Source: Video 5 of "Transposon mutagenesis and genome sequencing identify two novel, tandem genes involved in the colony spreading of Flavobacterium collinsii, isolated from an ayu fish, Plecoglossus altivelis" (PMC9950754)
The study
The authors use F. collinsii GiFuPREF103, a gliding bacterium isolated from the gills of an ayu fish. They made transposon mutants, picked ones with altered colony appearance, and compare their surface properties, motility and biofilms with the wild type.

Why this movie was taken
It is one of three films of colony margins, one per strain. This strain is FTN25, with a transposon in pep25, a gene for a predicted polysaccharide export protein. Cells were spotted on MCP agar, and the colony edge was imaged from beneath the inverted plate by phase contrast (20× objective). There is no fluorescent marker; the brown tint reports nothing. Single panel. The printed clock (h:mm:ss) runs from 0:00:00 to 0:30:00. The paper gives 30 s intervals, but 121 frames over 30 min would suggest about 15 s. Scale bar 100 µm.

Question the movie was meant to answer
How does the margin of this mutant's colony change over 30 min, and how do the bacteria there move?

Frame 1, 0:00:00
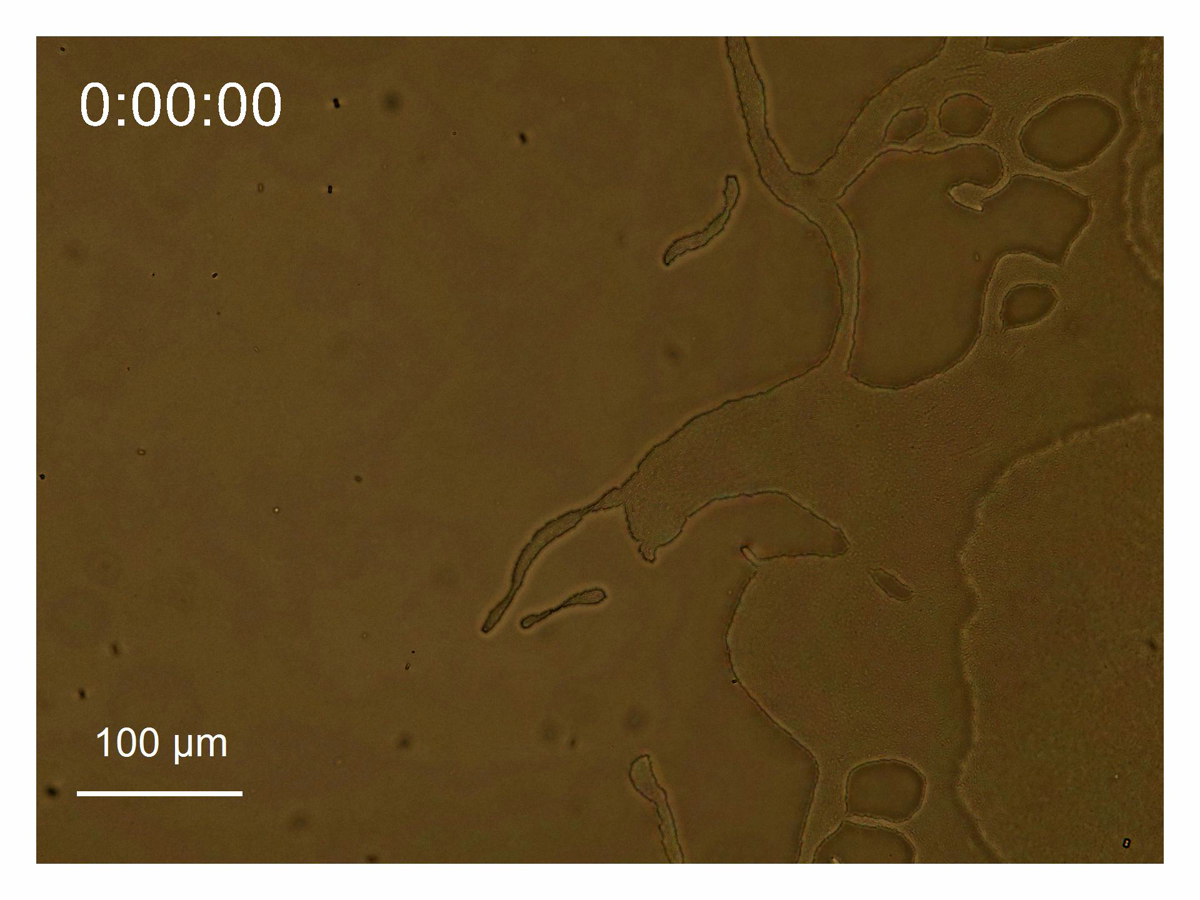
At the edge of this colony, flavobacteria spread over the agar as a thin, cohesive film of cells. In other flavobacteria, gliding needs neither flagella nor pili: a motor in the cell envelope, driven by the proton gradient (PMC8986121), carries adhesins such as SprB along the cell surface, and where they grip the agar the cell is pulled forward. On moist, nutrient-poor agar, neighbouring cells usually glide as groups, small clusters leading and others following (PMC7918930). In FTN25, the transposon interrupts pep25, so the mutant probably exports less of some surface polysaccharide, which could alter how cells stick to each other and to the agar. The film tests whether such cells can still glide and what kind of margin they build.

The colony has already spread. A thicker inner mass ends in a scalloped edge, and beyond it a thinner sheet, perhaps one or a few cells deep, sends out narrow arms, one reaching nearly 300 µm past that edge. Arms and sheet surround cell-free patches of agar, probably where advancing streams met and fused. Two small rafts, roughly 50 and 70 µm long, lie apart from the sheet, so groups have probably broken away and stayed together. This architecture suggests collective gliding is intact, but one frame cannot show movement, and single cells are barely resolved.

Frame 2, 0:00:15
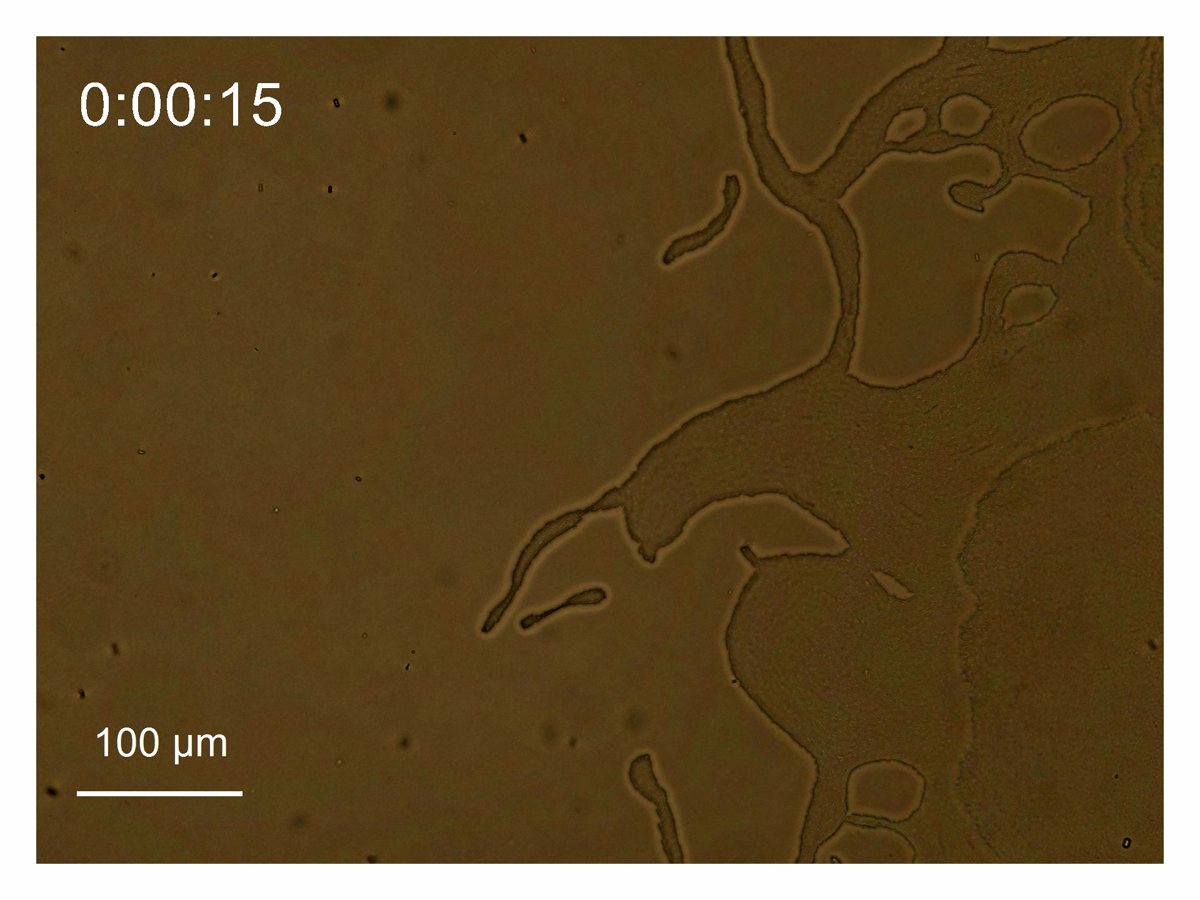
The colony margin is essentially holding its position over these 15 s. The long arm's tip, the detached rafts and the cell-free patches keep their places to within a few micrometres, so any advance of the film here is slow. In other flavobacteria, single cells on glass glide at roughly 1-2 µm per second and could cover 15-30 µm in this time. FTN25's groups are not spreading outward at that pace, probably because cohesion, friction with the agar and frequent reversals cancel much of the cells' motion. A still outline does not rule out cells gliding back and forth inside the sheet.

The darker cell film and brighter halo come from a focus shift, not from cell growth or thickening. The sharper focus does reveal short streaks in the sheet, many running roughly along it toward the arm. These are probably aligned rods or small files of cells, an arrangement that would favour coordinated gliding, but their movement cannot yet be followed.

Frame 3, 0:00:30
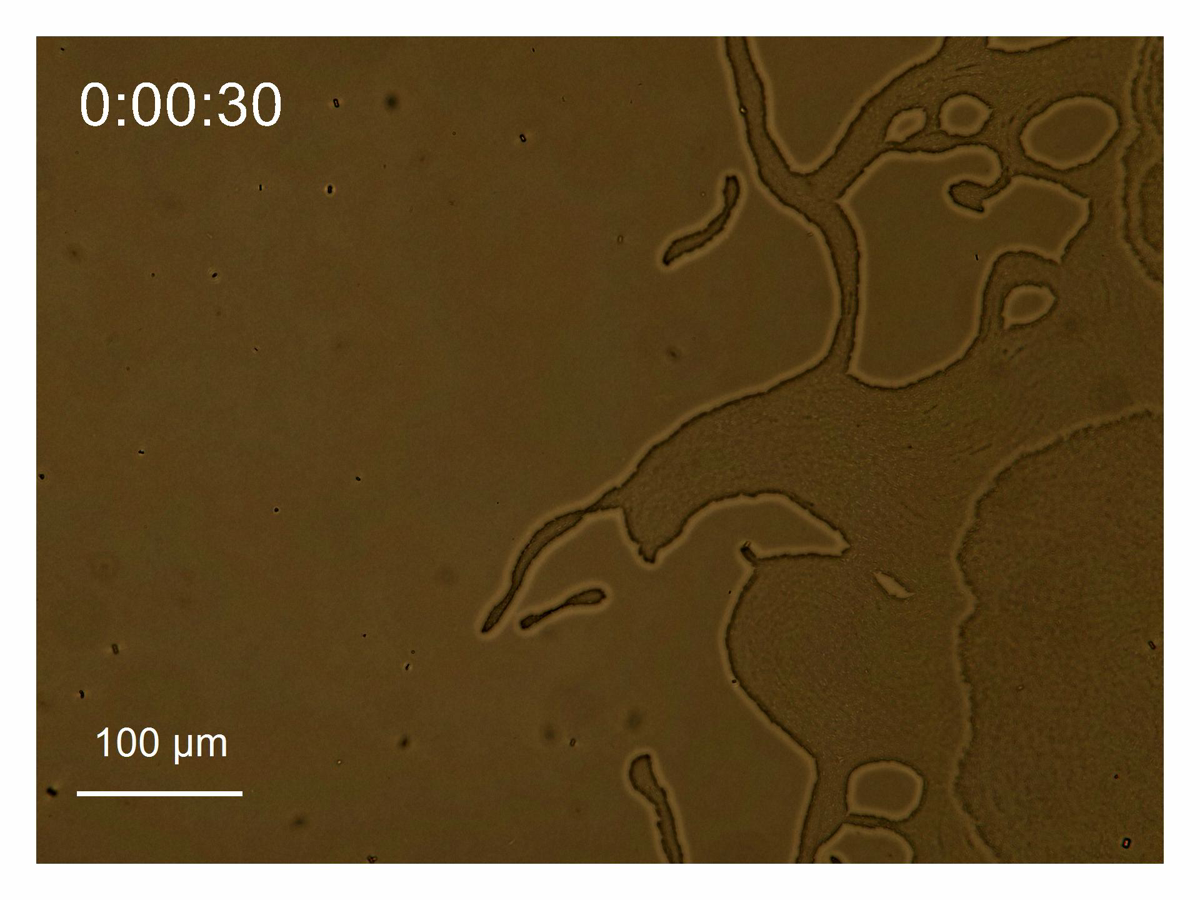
Cells inside the film are streaming slowly while the colony's outline holds its place. Near the base of the long arm, the fine streaks of the sheet shift together by about 0.7 µm toward the arm and the spur beside it, roughly 0.045 µm per second, whereas specks on the bare agar stay put. Focus has changed slightly, so the figure is rough. Neighbouring streaks keep their pattern as they shift, so cells probably travel as one cohesive stream, far slower than single flavobacteria on glass in other work.

The long arm, its narrow neck, the detached rafts and the cell-free patches keep their outlines to within about 2 µm, so net advance of the outer edge over these 15 s is below roughly 0.15 µm per second. The rafts have no visible link to the sheet, so a tether to the colony alone cannot explain their stillness. Cells within each raft may be pulling in opposing directions, or adhesion and the thin film of surface water may be holding the group down. The scattered specks ahead of the colony are probably particles in the agar rather than scout cells.

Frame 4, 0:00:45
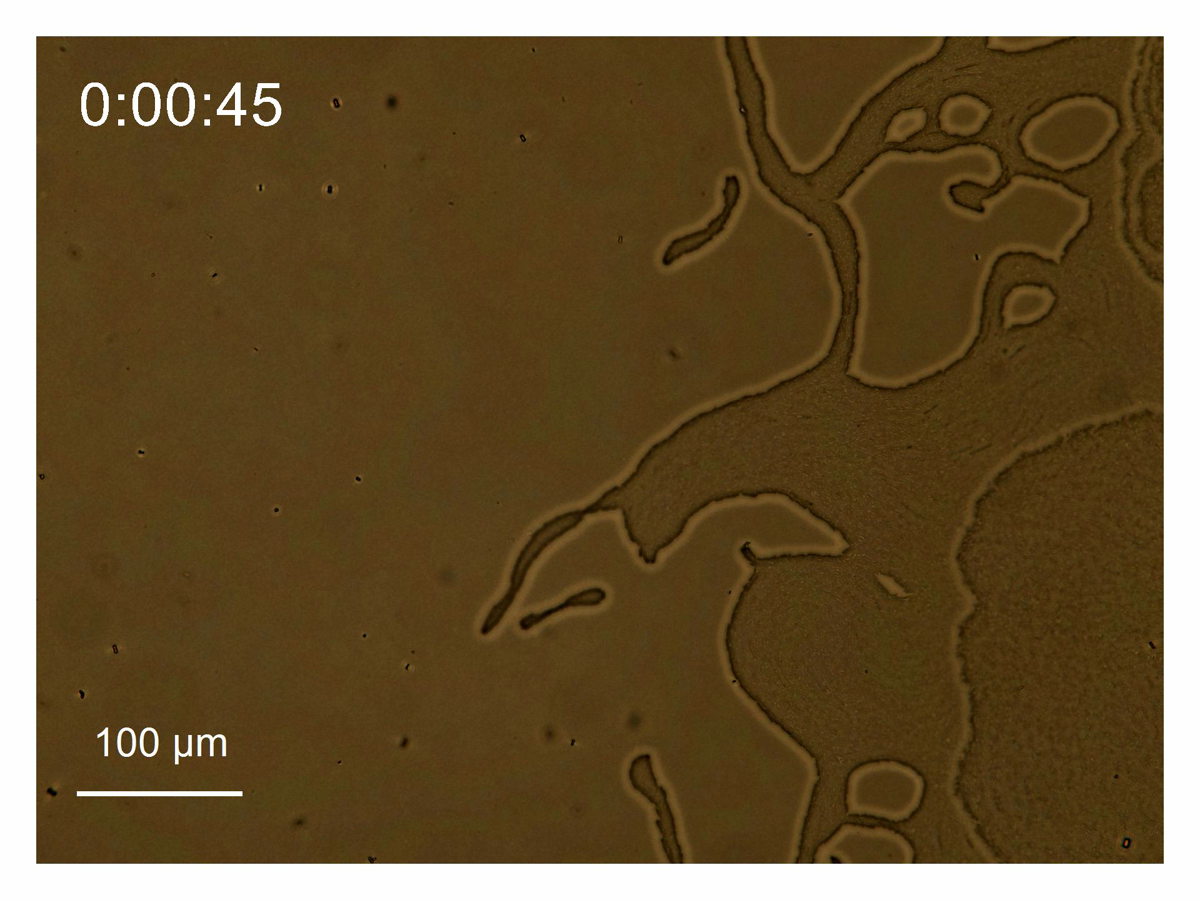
Cells keep streaming through the sheet toward the base of the long arm and the spur, again about 0.5-0.75 µm in 15 s, or 0.03-0.05 µm per second. The stream weakens toward the thicker inner mass and in the sheet's rounded lobe below the bay, so flow is concentrated along the route to the projections. Inside the sheet, a slender slit about 28 µm long and 6 µm wide has lost roughly a sixth of its open area, so cells are moving into it.

The outer margin shows no clear net movement: the long arm, its neck, the rafts and the large cell-free patches stay within about 2 µm of where they were. Arriving cells must therefore pack in, thicken the film or advance by less than this. The flow is too fast to be division on the spot: with a doubling time of an hour or more, which is likely here, the film would enlarge by less than about 1% in 45 s. Growth summed over the whole sheet behind could still push it, as could collective gliding. Aligned streaks beside the inner mass stand out more clearly, but focus has shifted again, so they are not evidence of new alignment.

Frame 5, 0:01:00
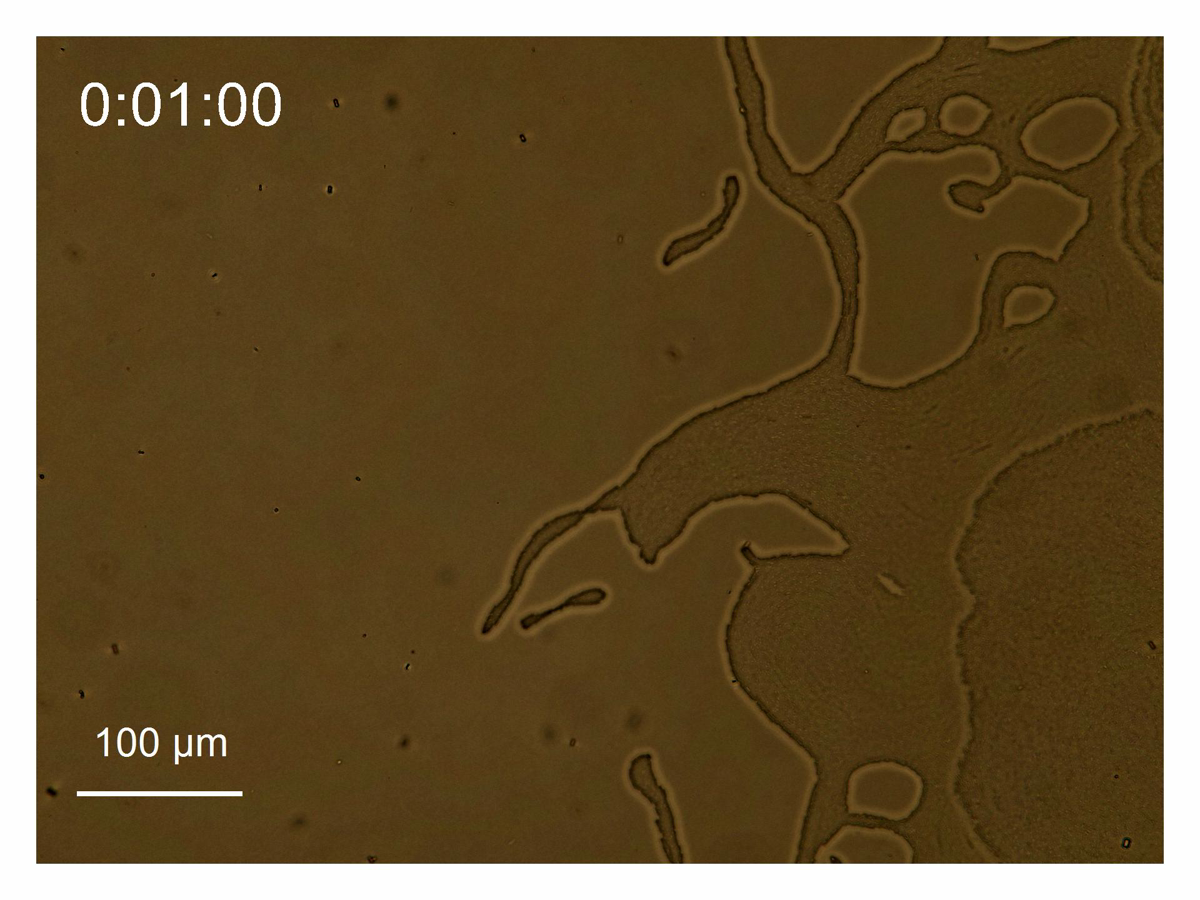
Cells are closing the slit inside the sheet. Its open area has dropped by about a quarter in 15 s and its ends are drawing in, from about 28 to about 23 µm, while its centre keeps its place. The loss has been steady through two focus settings, so it is real rather than optical. Rods gliding along the gap or cohesion and surface water pulling its walls together could each do this.

The sheet keeps streaming toward the arm base and spur, now about 0.7-0.8 µm in 15 s. The film around the slit barely drifts, so the slit is filled from its own borders rather than carried away. The outer edge still stands: the arm, rafts and large cell-free patches show no displacement above about 2 µm, putting steady net advance below roughly 0.03 µm per second. The arm's neck, about 8 µm wide, neither thins nor breaks, so the film shows no sign of retracting or pinching off a new raft. Contact with the agar probably pins these elongated shapes, since a freely relaxing liquid-like film would tend to round up.

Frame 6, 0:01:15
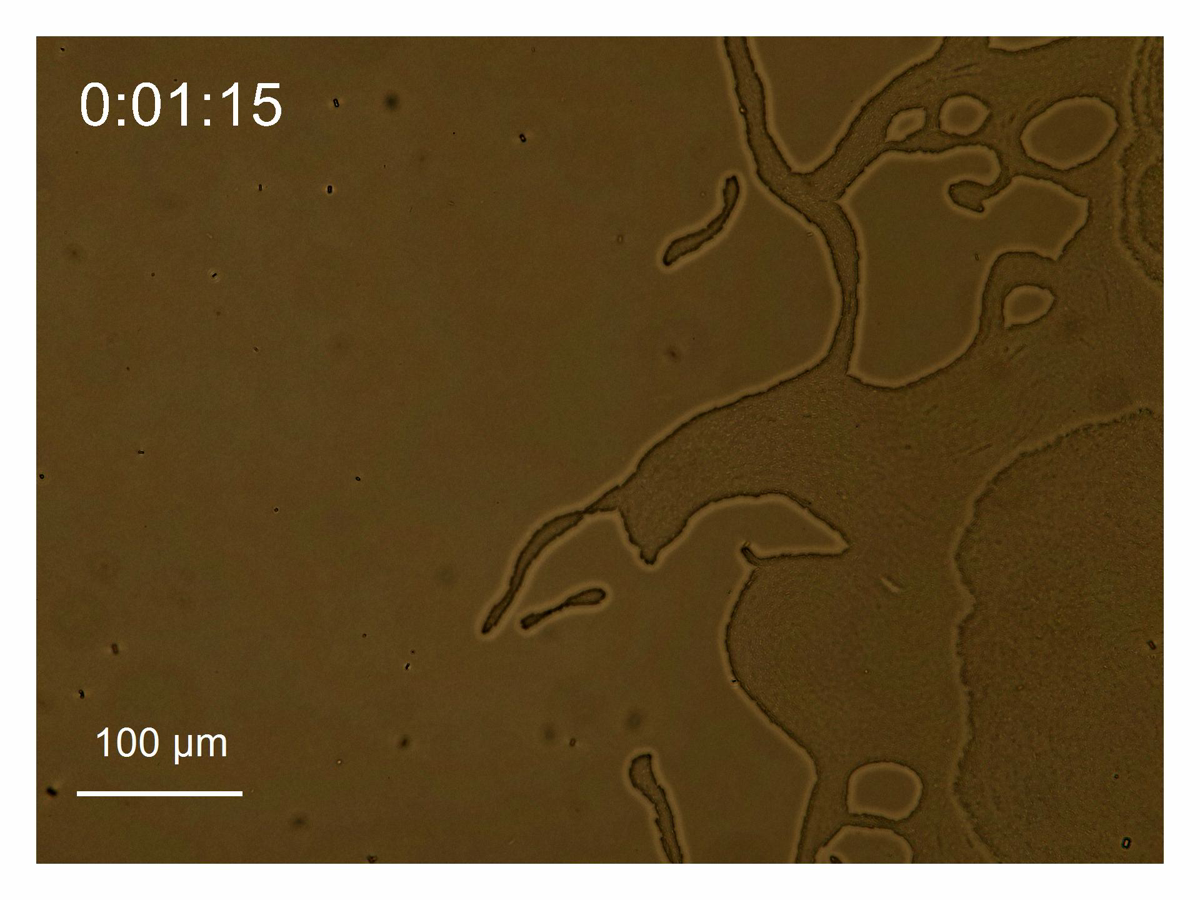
Cells keep closing the slit: it has lost another third of its open area in 15 s and is now less than half its size at 0:15. The walls come together at a nearly constant rate, so the closure is a steady inflow and not a flicker of focus. Its position is unchanged, which suggests local filling from the surrounding cells.

The film beside the arm base continues to slide toward the arm and spur by about half a micrometre per 15 s. Even so, the outer margin stays within the roughly 2 µm that can be judged: the long arm, its neck, the rafts and the large cell-free patches keep their positions, and the film is neither retracting nor opening new gaps. A moving interior behind a still edge shows that cells are not stuck to one another or to agar already covered. The resistance probably lies at the boundary with bare agar, where surface water or adhesion may hold the outermost cells.

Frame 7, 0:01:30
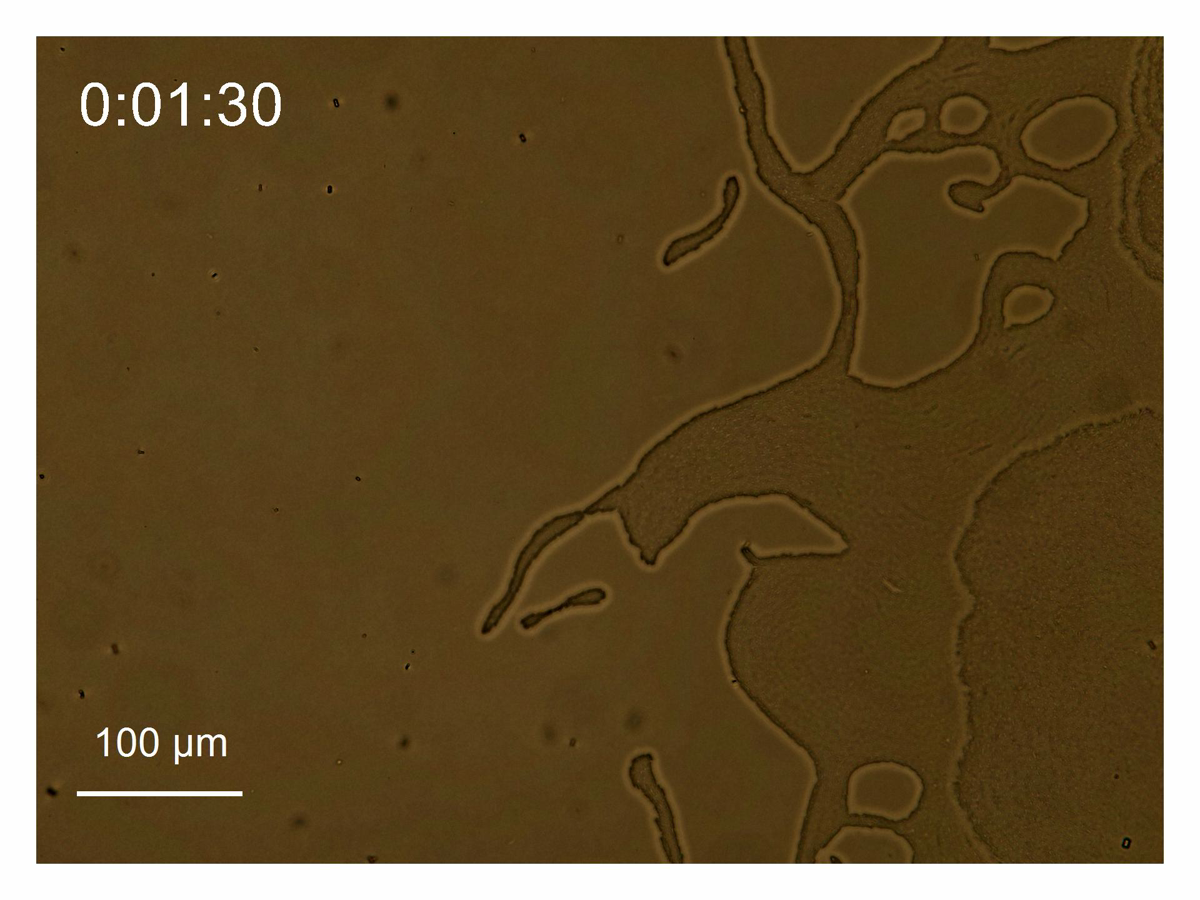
Cells have nearly filled the slit, which has lost about another third of its area and is now a narrow sliver. Local rearrangement behind the edge is therefore established, because the loss has continued step by step at changing focus.

Two slower movements are also becoming measurable. The edge of the thicker inner mass has crept 1-2.5 µm over the sheet since 0:30, about 0.02-0.04 µm per second, and the sheet still streams toward the arm base and spur at 0.03-0.05 µm per second. FTN25 cells can thus move together within the film. The long arm, its neck, the rafts and the large cell-free patches still hold within about 2 µm, and no group has clearly moved out onto the bare agar ahead of the arm. Cohesion or surface water probably holds that boundary in place; what drives the interior, whether gliding, growth or both, cannot be told from the flow alone.

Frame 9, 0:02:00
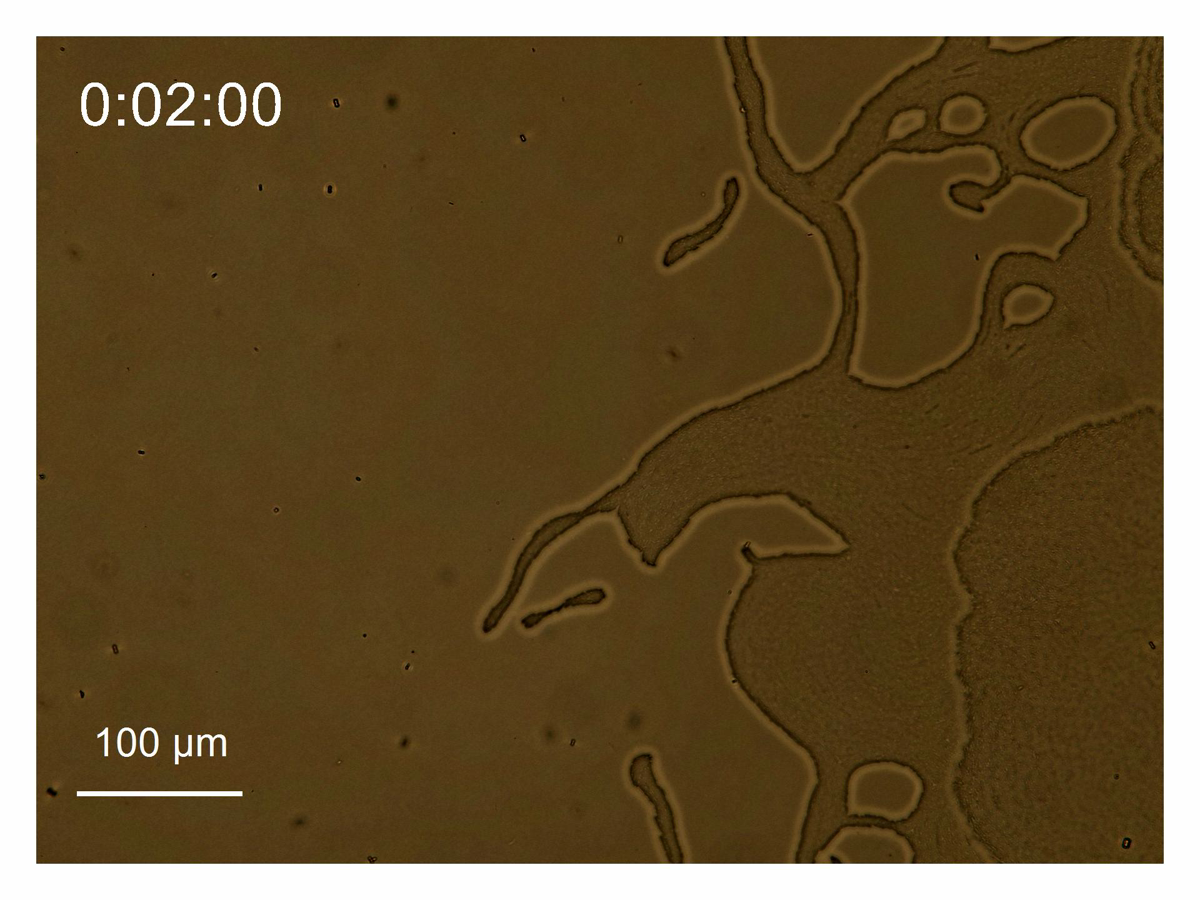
Cells have closed the slit completely: only a trace remained at 0:01:45 and none is left at 0:02:00. A gap about 28 µm long and 6 µm wide, several rods across, was filled in under two minutes. Its walls needed to move only about 3 µm each, so rods gliding along it or being drawn together by cohesion or surface water could both have done it. Its disappearance alone therefore does not prove active gliding.

The sheet keeps streaming toward the arm and spur, and the spur has begun to respond, its tip advancing roughly 1 µm in these 30 s and about 2 µm since 0:15. The inner mass's edge has crept 1.5-4 µm since 0:30, and the enclosed gaps have shrunk by a few per cent. The long arm's tip and the rafts have not clearly moved, so the outer edge is held in most places but not everywhere. A flow lasting two minutes in one direction, into a projection that then lengthens, fits collective gliding, though growth behind could also push it.

